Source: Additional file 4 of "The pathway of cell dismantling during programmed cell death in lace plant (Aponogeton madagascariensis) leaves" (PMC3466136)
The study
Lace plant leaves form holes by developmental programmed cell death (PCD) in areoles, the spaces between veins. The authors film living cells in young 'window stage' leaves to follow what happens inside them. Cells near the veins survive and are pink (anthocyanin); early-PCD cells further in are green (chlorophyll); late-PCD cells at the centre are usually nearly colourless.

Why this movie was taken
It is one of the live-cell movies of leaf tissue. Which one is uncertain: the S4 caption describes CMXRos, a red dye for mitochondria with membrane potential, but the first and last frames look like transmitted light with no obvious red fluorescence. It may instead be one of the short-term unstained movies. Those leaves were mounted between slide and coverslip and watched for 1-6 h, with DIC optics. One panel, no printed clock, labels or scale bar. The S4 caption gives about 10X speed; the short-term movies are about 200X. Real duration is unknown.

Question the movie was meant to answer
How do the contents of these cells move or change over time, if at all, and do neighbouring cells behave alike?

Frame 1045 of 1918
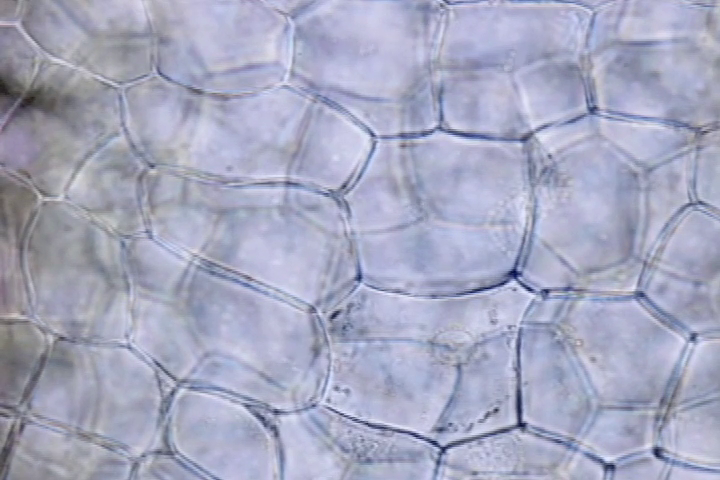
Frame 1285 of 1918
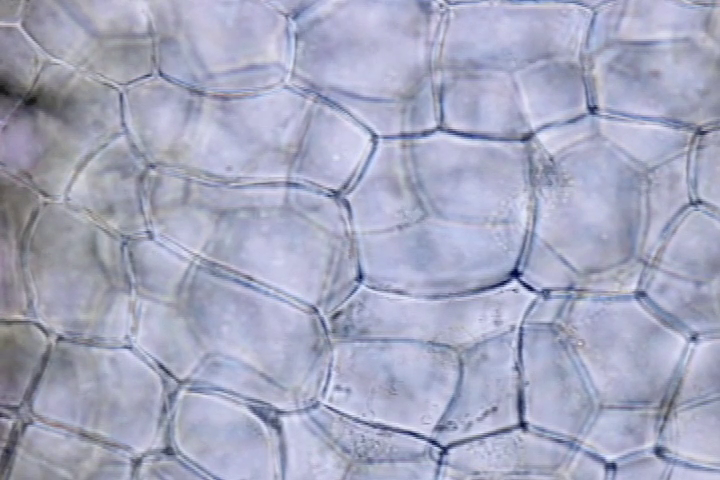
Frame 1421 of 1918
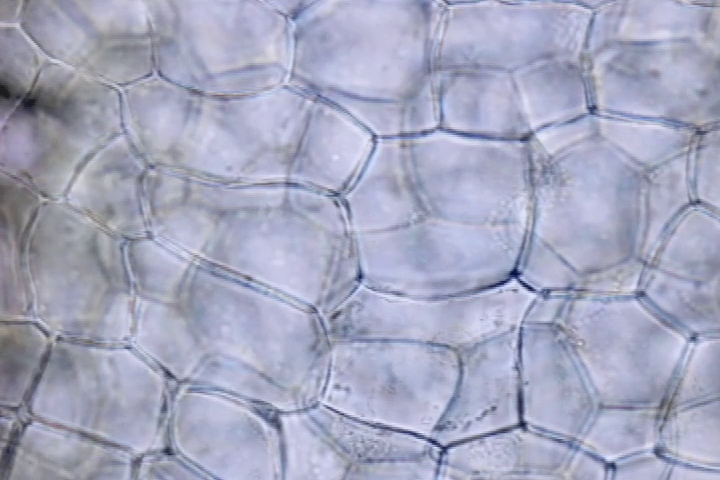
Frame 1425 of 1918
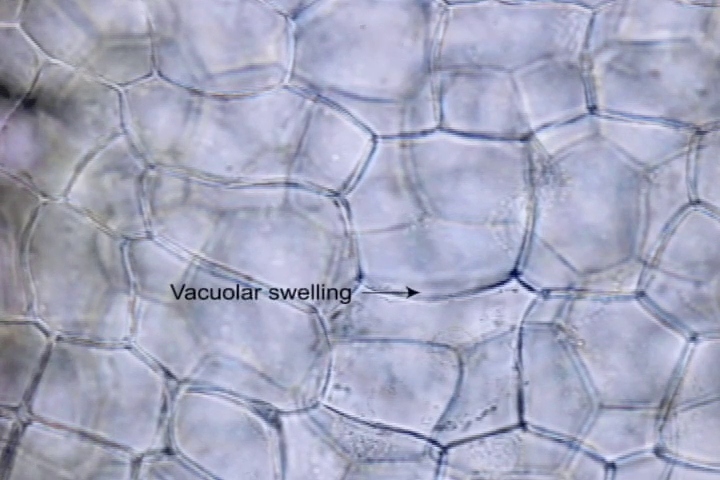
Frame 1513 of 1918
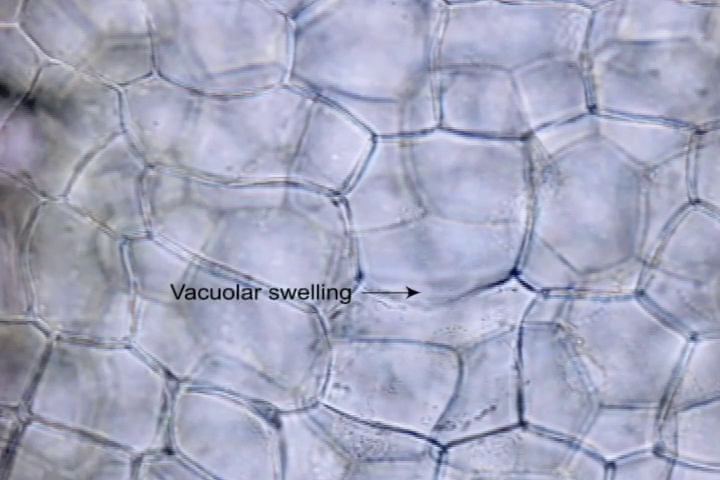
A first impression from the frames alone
The shared wall bulges long after the cell below deflates, so lost support alone does not explain the 'vacuolar swelling'. Seen: the cell below shows signs of turgor loss at about 833-869. The central cell's lower wall keeps a shallow curve until about 1425, is pushed outward mainly by 1513, then moves back in one step at about 1589-1593 with all the cell's walls. Inference: if lost support alone caused the bulge, most of it should have come elastically at about 850. The delay points to rising pressure in the central cell or late weakening of the wall. The partial recoil shows that at least some of the strain was elastic. The wall may therefore work as a natural pressure gauge that dates the loss of sealing in the central cell.

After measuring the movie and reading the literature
Dying cell bulges late into dead neighbour
In one cell of a leaf that makes holes by killing its own cells, the wall bulged into an already slack neighbour long after that neighbour deflated, and sprang part-way back when the cell itself seemed to lose pressure.

First, the limits. This is 1 wall of 1 cell. The tests that would settle the cause (pressure, wall stiffness, membrane markers, controlled ablation) cannot be run on these files. The one usable comparison, a wall in S6, shows the opposite timing: an edge moves about 10 px at about frame 557, just as the cell it faces collapses. Late bulging is therefore not the rule.

The first reader was right that the shared wall bulges late, but wrong about when the cell below went slack.

The wall's depth below its corner-to-corner chord barely changes from frame 869 (22.5 px) to 1201 (22.6). It creeps to 24.5 px by 1417, rises to 33.5 px by 1529 and stays near there to 1585. Corners and distant vertices move at most about 2 px, so this is not drift. The wall goes out of focus while it bulges, so some motion may be in depth. It is still 30-31.5 px deep when sharp again at 1593-1605.

The neighbour's pressure loss is hidden in an edit. Between frames 265 and 269 the cell below shrinks by 2.6%, the central cell grows by 0.95%, and the wall sinks by about 1.7 px. The lower cell's organelle cluster jitters before the cut and is still after it, while the central cell's keeps moving. By the paper's own sequence, a still cluster follows tonoplast rupture. What happens at 829-869 is detachment of contents in a cell already deflated. The prompt response did occur, at about a fifth of the later bulge; the lag is about 1,150 frames plus the gap.

The recoil is real but lasts about 16 frames. Area falls 2.9% by 1593 and 5.4% by 1605; every wall moves inward, the bulged one least. I infer loss of pressure from 1589, about 60 frames after the authors' queried rupture label. The cluster was still moving in 1535-1585.

Why the delay? Rising pressure should also bow the other walls outward. They do not, and the right wall drifts inward from about 1300. That favours local yielding, consistent with the paper's early wall changes. But those walls face cells that may have changed too, and the bulge later relaxes to 25.8 px, so swelling is not excluded.

The paper labels the event vacuolar swelling and, in the text and the two figures I saw (7 and 8), does not measure the wall. Swelling before rupture is known in this plant (PMC4302576), and bulging into an emptied neighbour is ordinary mechanics. What is left as new is the timing in one cell.

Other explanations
Rising pressure (the authors' vacuolar swelling), about 35%. For: it comes just before the cell's own loss of pressure; swelling before tonoplast rupture is reported in the paper and in PMC4302576; the unsupported wall would give first; most of the bulge is eventually lost. Against: no outward bowing elsewhere.
Further loss of residual support below (dead contents, underlying mesophyll), about 10%. For: the wall is pressed against debris and a mesophyll layer. Against: nothing visible changes in the cell below at 1417.
Focus or depth change alone, about 10%. For: the wall defocuses during the bulge. Against: still 30-31.5 px deep when sharp at 1593-1605 versus 24.5 px at 1417; corners stay put.
Immediate elastic bulge from the neighbour's deflation alone: rejected as the whole cause here, though it fits the 265/269 step and the S6 wall.
Stage drift or a splice: rejected for 1417-1605, but a splice does hide the neighbour's deflation.

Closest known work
Nearest opened: PMC4302576 (passages), same plant: vacuolar swelling before tonoplast collapse in developmental and most induced deaths. Same: swelling just before death. Differs: the passages read do not treat a wall bulging into a dead neighbour or its timing.
PMC3466136 (opened): same movie; vacuole swelling then tonoplast rupture and early wall changes; no wall-shape measurement.
PMC6900583 (opened by keyword): review of cell ablation in roots; no match for turgor, swelling, bulging or expansion.
PMC6322575 (not opened; abstract opening in search): sugarcane aerenchyma, cell expansion and pectin loss leading to wall modification; similar idea of softening walls.
Left as new: the measured lag and recoil of one wall. That turgid cells bulge into emptied neighbours is established knowledge; I did not find a paper timing it in developmental cell death, in a short search.

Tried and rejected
A first automatic wall trace followed the caption arrows at 1425-1590 and was discarded; the second uses columns right of the arrow tip with continuity. Optical flow under-reads the bulge while the wall is blurred, so it was used only for the 265/269 cut and the recoil. The lower cell's +1.28% at 825-869 goes against deflation then, but is probably affected by contents detaching and was not read as re-inflation. The left-bottom vertex track near (318,322) was unstable before about 1200 and ignored. Chord tracking in S6 was coarse, so only the abrupt step is used. Not done: tracing walls of the other dying cells in the field.

